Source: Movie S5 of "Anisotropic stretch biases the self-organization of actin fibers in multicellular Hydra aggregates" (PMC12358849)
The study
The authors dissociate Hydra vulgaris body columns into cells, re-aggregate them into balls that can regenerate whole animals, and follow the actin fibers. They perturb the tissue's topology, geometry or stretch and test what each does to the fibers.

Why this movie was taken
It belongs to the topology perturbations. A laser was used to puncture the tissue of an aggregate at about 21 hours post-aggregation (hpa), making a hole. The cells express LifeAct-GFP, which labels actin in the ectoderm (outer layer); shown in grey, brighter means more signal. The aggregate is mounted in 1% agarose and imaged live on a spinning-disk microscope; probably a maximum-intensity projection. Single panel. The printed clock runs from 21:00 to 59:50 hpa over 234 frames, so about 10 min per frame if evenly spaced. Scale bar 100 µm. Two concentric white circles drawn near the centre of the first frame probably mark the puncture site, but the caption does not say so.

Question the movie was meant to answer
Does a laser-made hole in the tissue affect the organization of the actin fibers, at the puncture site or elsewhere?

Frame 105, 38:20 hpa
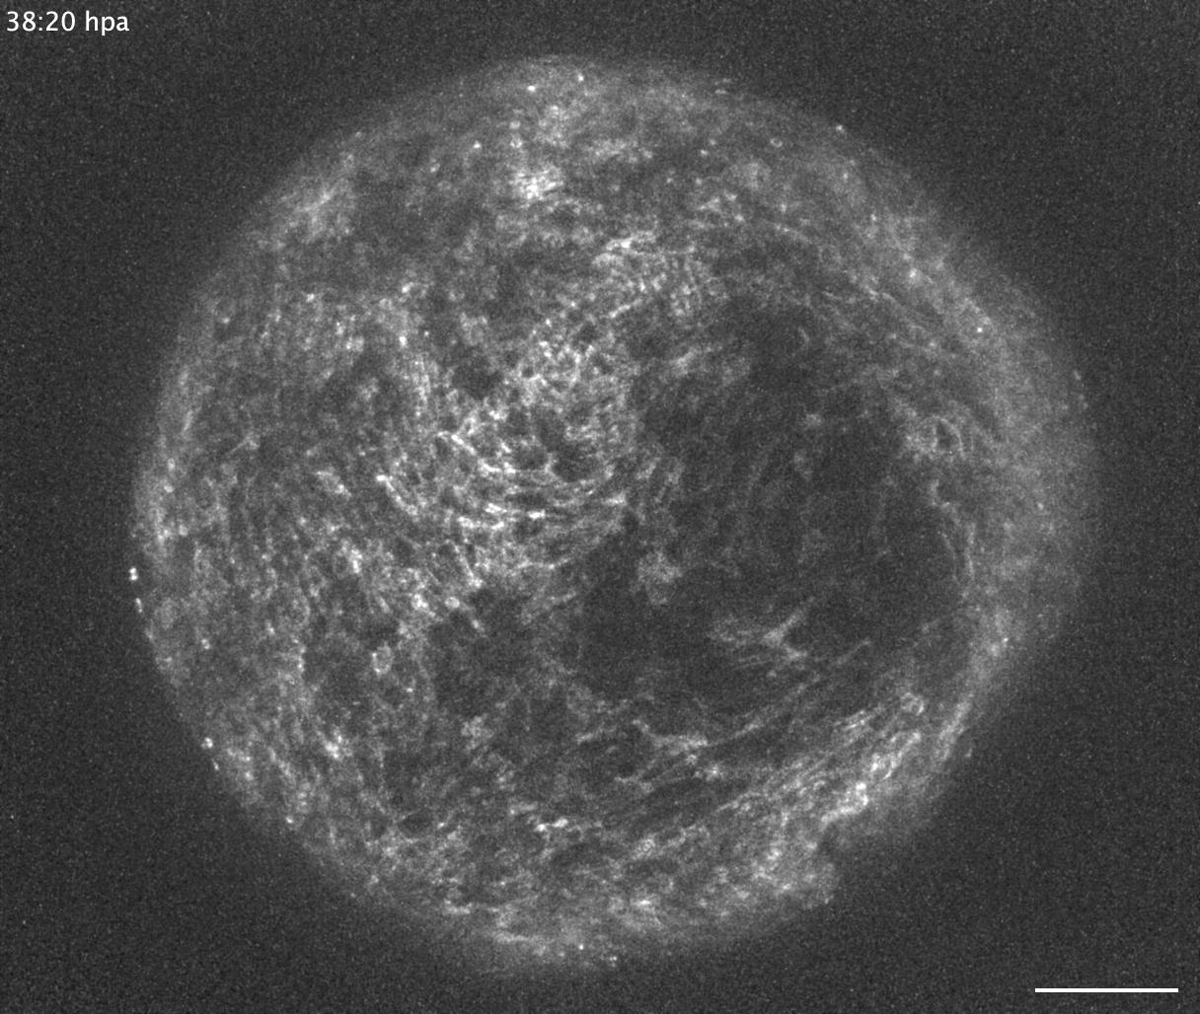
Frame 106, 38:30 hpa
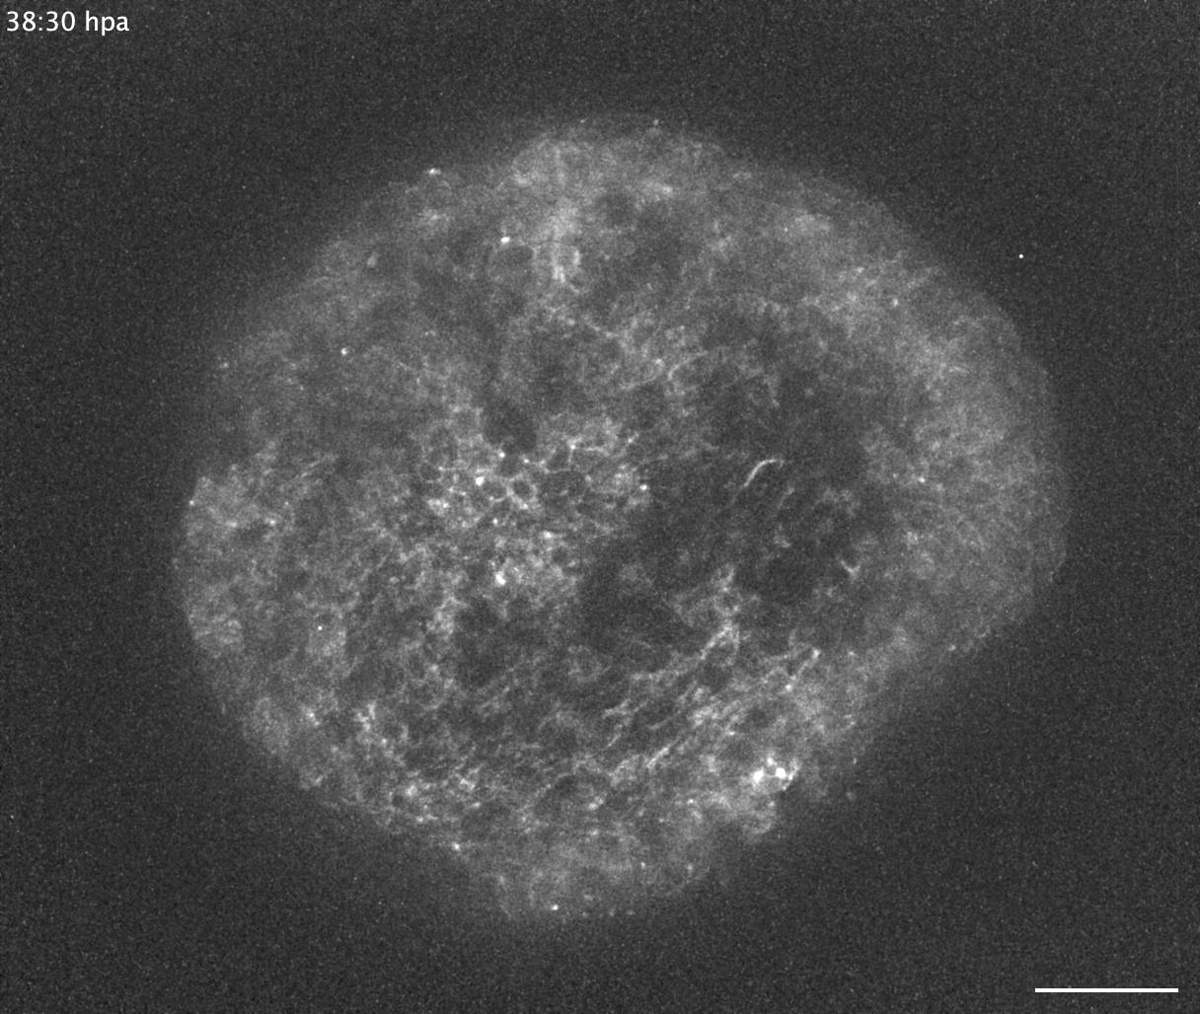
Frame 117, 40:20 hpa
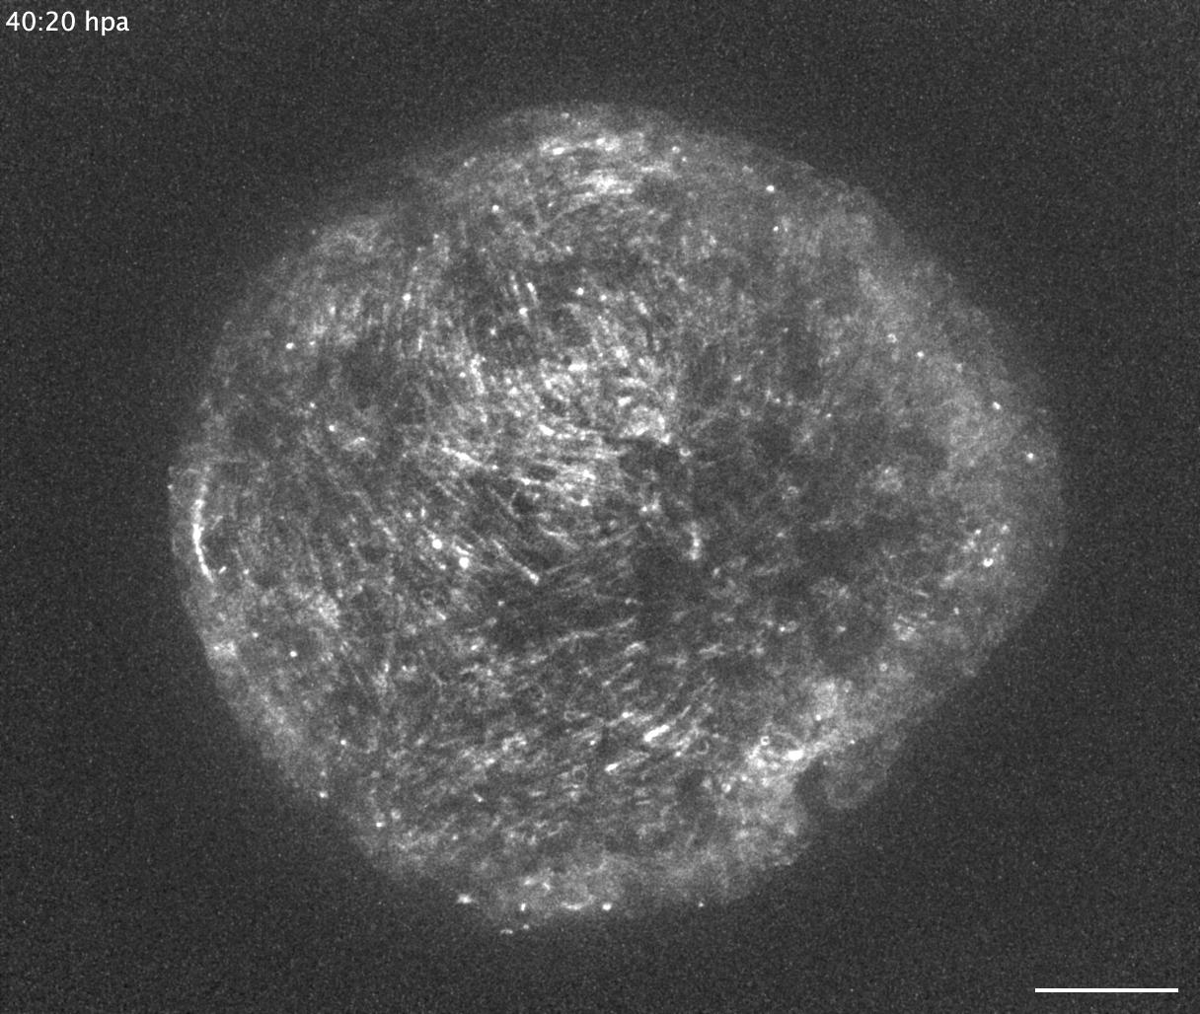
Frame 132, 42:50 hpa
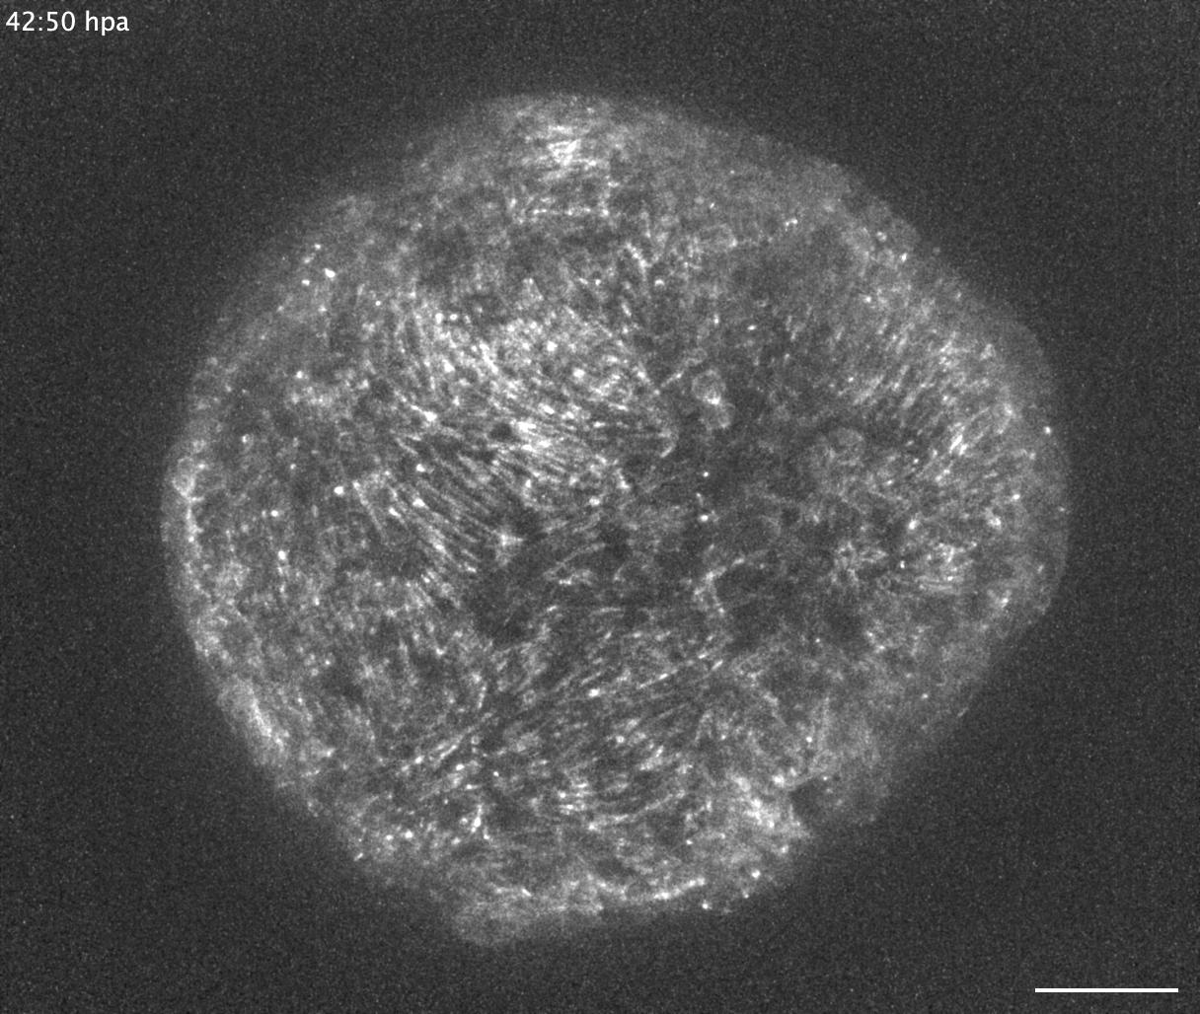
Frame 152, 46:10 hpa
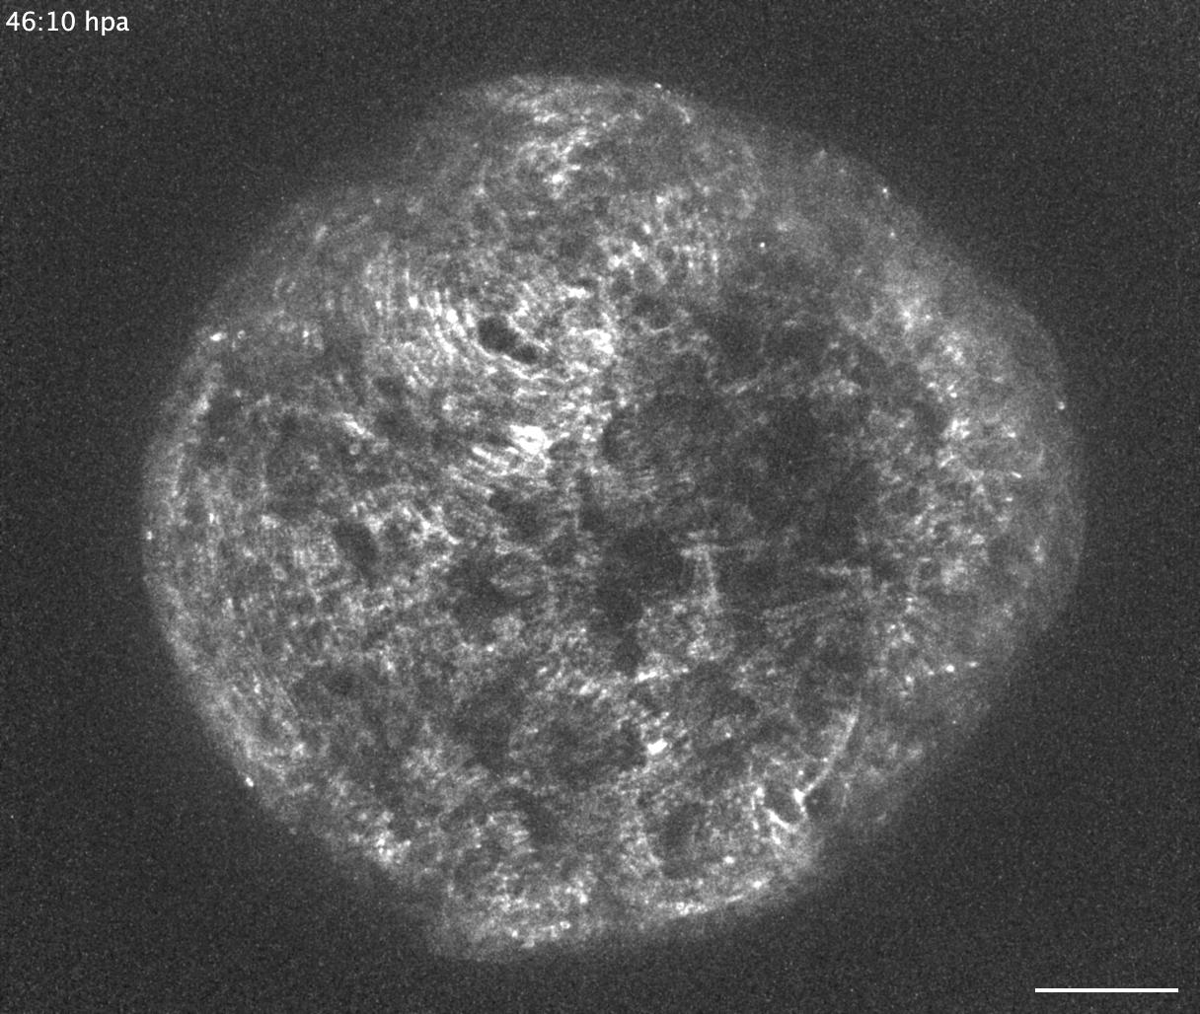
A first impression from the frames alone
Fiber-obscuring episodes recur at a nearly fixed interval of about 2.5-2.7 h. Seen: parallel strands turn into mesh at about 38:20, 41:00, 43:30-43:40 and 46:10, giving three successive gaps of about 150-160 min. Later episodes fall at 54:50, 56:20 and 59:00, and the last gap is again about 160 min. No comparably clear episode was noted for about 8 h after the second deflation. Inference: the shell may have a slow rhythm of strong contraction, perhaps paced by filling, excitability or recovery of the contractile cells, which pauses or becomes hard to see when the tissue is slack. The earlier notes treat these as separate events and do not consider timing. Weaknesses: few intervals, one exception of 90 min, and 10 min sampling that can miss or alias brief contractions.

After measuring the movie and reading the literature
Brief tissue contractions recur, but not reliably clocked
In one regenerating ball of Hydra cells, the ordered actin strands turn briefly into a mesh seven times in 21 hours, probably because the muscle-like layer contracts, but the timings do not establish a regular two-and-a-half-hour clock and a sister movie shows other spacings.

Untested first: nothing here measures contraction or its trigger directly, and one aggregate sampled every 10 min cannot prove a clock.

The ectoderm of a Hydra aggregate is a sheet of muscle-like cells around a fluid-filled lumen. In this laser-punctured aggregate the actin strands disappear into a mesh for one or two frames and then return. The first reader listed seven episodes. An automatic coherence score marks all seven to within one frame and nothing else at its main threshold. For two of the seven, however, it marks the deflation itself, which the authors warn can lower such scores artificially. Five of seven stand apart from deflation. A second scoring adds one marginal unlisted frame, 34:50.

Contraction is the likely cause. In close-up the dense patch bunches up and similar strands reappear. The sparse core widens in 4 of 5 non-deflation events (p = 0.001), not at 59:00. Fine texture falls in all five but not in four controls. Blur could contribute, but would not widen the core. Two of seven episodes come one frame before a 20-25% loss of area. The unpunctured aggregate in Movie S10 shows five comparable episodes as its protrusion pulls back, so the puncture is not required. Movie S2 shows only patches deforming, with strands still visible: 1 of 2 movies repeats the episode.

The clock is not established. Gaps are 160, 150, 160, 520, 90 and 160 min. Four alike of six is unusual by chance (p = 0.006-0.017), but the test followed the observation. The best scanned period is 77 min, and the five non-deflation events give p = 0.37. S10 spacings are about 70-110 min. Weaker movements occur between episodes, and such events in fragments last about 7 min, so sampling may miss many.

The eight-hour pause is real at this sampling. It suggested that strong episodes need a distended shell, with p = 0.008 after the first deflation, but without deflation-linked events this weakens to p = 0.05-0.14, and the first inflation passed the same size with no comparable dip for about six hours.

The paper mentions local reversible constrictions in Movie S2 but no timing. Fig. S3A shows six stills of this movie, none in an episode. The nearest result, PMC11925399, already describes recurrent fibre contractions that stretch disordered foci and may rupture them, about once an hour. What remains is one further case of that, in an aggregate. Imaging several aggregates every 1-2 min would decide the rhythm.

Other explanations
1. Slow pacemaker of about 155 min (10%). For: 4 of 6 gaps at 150-160 min. Against: 54:50 is half a cycle off, three beats missing, best period 77 min, p = 0.37 without deflation-linked events, 0 of 2 other movies.
2. Focus, motion blur or stack jitter as sole cause (15%). For: fine power falls more than coarse power, and even the noise band falls to 0.75-0.88. Against: core widens in 4 of 5, cells remain visible, centroid moves 1-4 px, stack covers about 300 µm.
3. Index failure through fibre packing, as the authors say for deflation. Probably part of why the score drops; still needs a real change of tissue, and may fully explain the score at 38:30 and 46:20.
4. True loss of fibre order (5%). Against: similar strands are visible again in 10-30 min.
5. Aliasing of frequent short contractions (35%, about timing, compatible with contraction). For: fragments show about 1 large event per hour lasting 7±6 min, shorter than the 10 min step; weaker movements between episodes. Against: 4 of 5 non-deflation episodes pass the -2.5 MAD threshold in two successive frames.

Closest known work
PMC11925399 (opened), nearest: regenerating Hydra fragments; recurring transient contractions of ectodermal actomyosin fibres stretch disordered foci and can end in rupture; duration 7±6 min, n=375, about 1 large event per hour at the future head. Same: bunching of ordered fibres, stretch of a sparse focus, link to rupture. Differs: inherited fibres, 2-2.5 min sampling, rate but no period in the parts read. Left as new: the same kind of event in one aggregate with fibres built from scratch, plus its timings.
PMC12358849 (source, opened): local reversible constrictions, no timing.
PMC8664257 and PMC12286253 (passages): inflation-rupture cycles, not episodes between ruptures.
PMC7452734 (abstract only): contraction bursts in polyps vary with conditions.

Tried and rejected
First measurement run returned nothing and was redone. A fixed clock was tested by gap matching, scanned Rayleigh score and autocorrelation: not established. A distension threshold looked strong (p = 0.008) and weakened to p = 0.05-0.14 without deflation-linked events. Before/after correlation gave only weak return (0.1-0.5) and the script stopped on an index error. S2 dips were viewed and rejected as shell-wide mesh; its frame correlations are near zero at late times. Cause and pacing not testable: no calcium, pressure or z data.

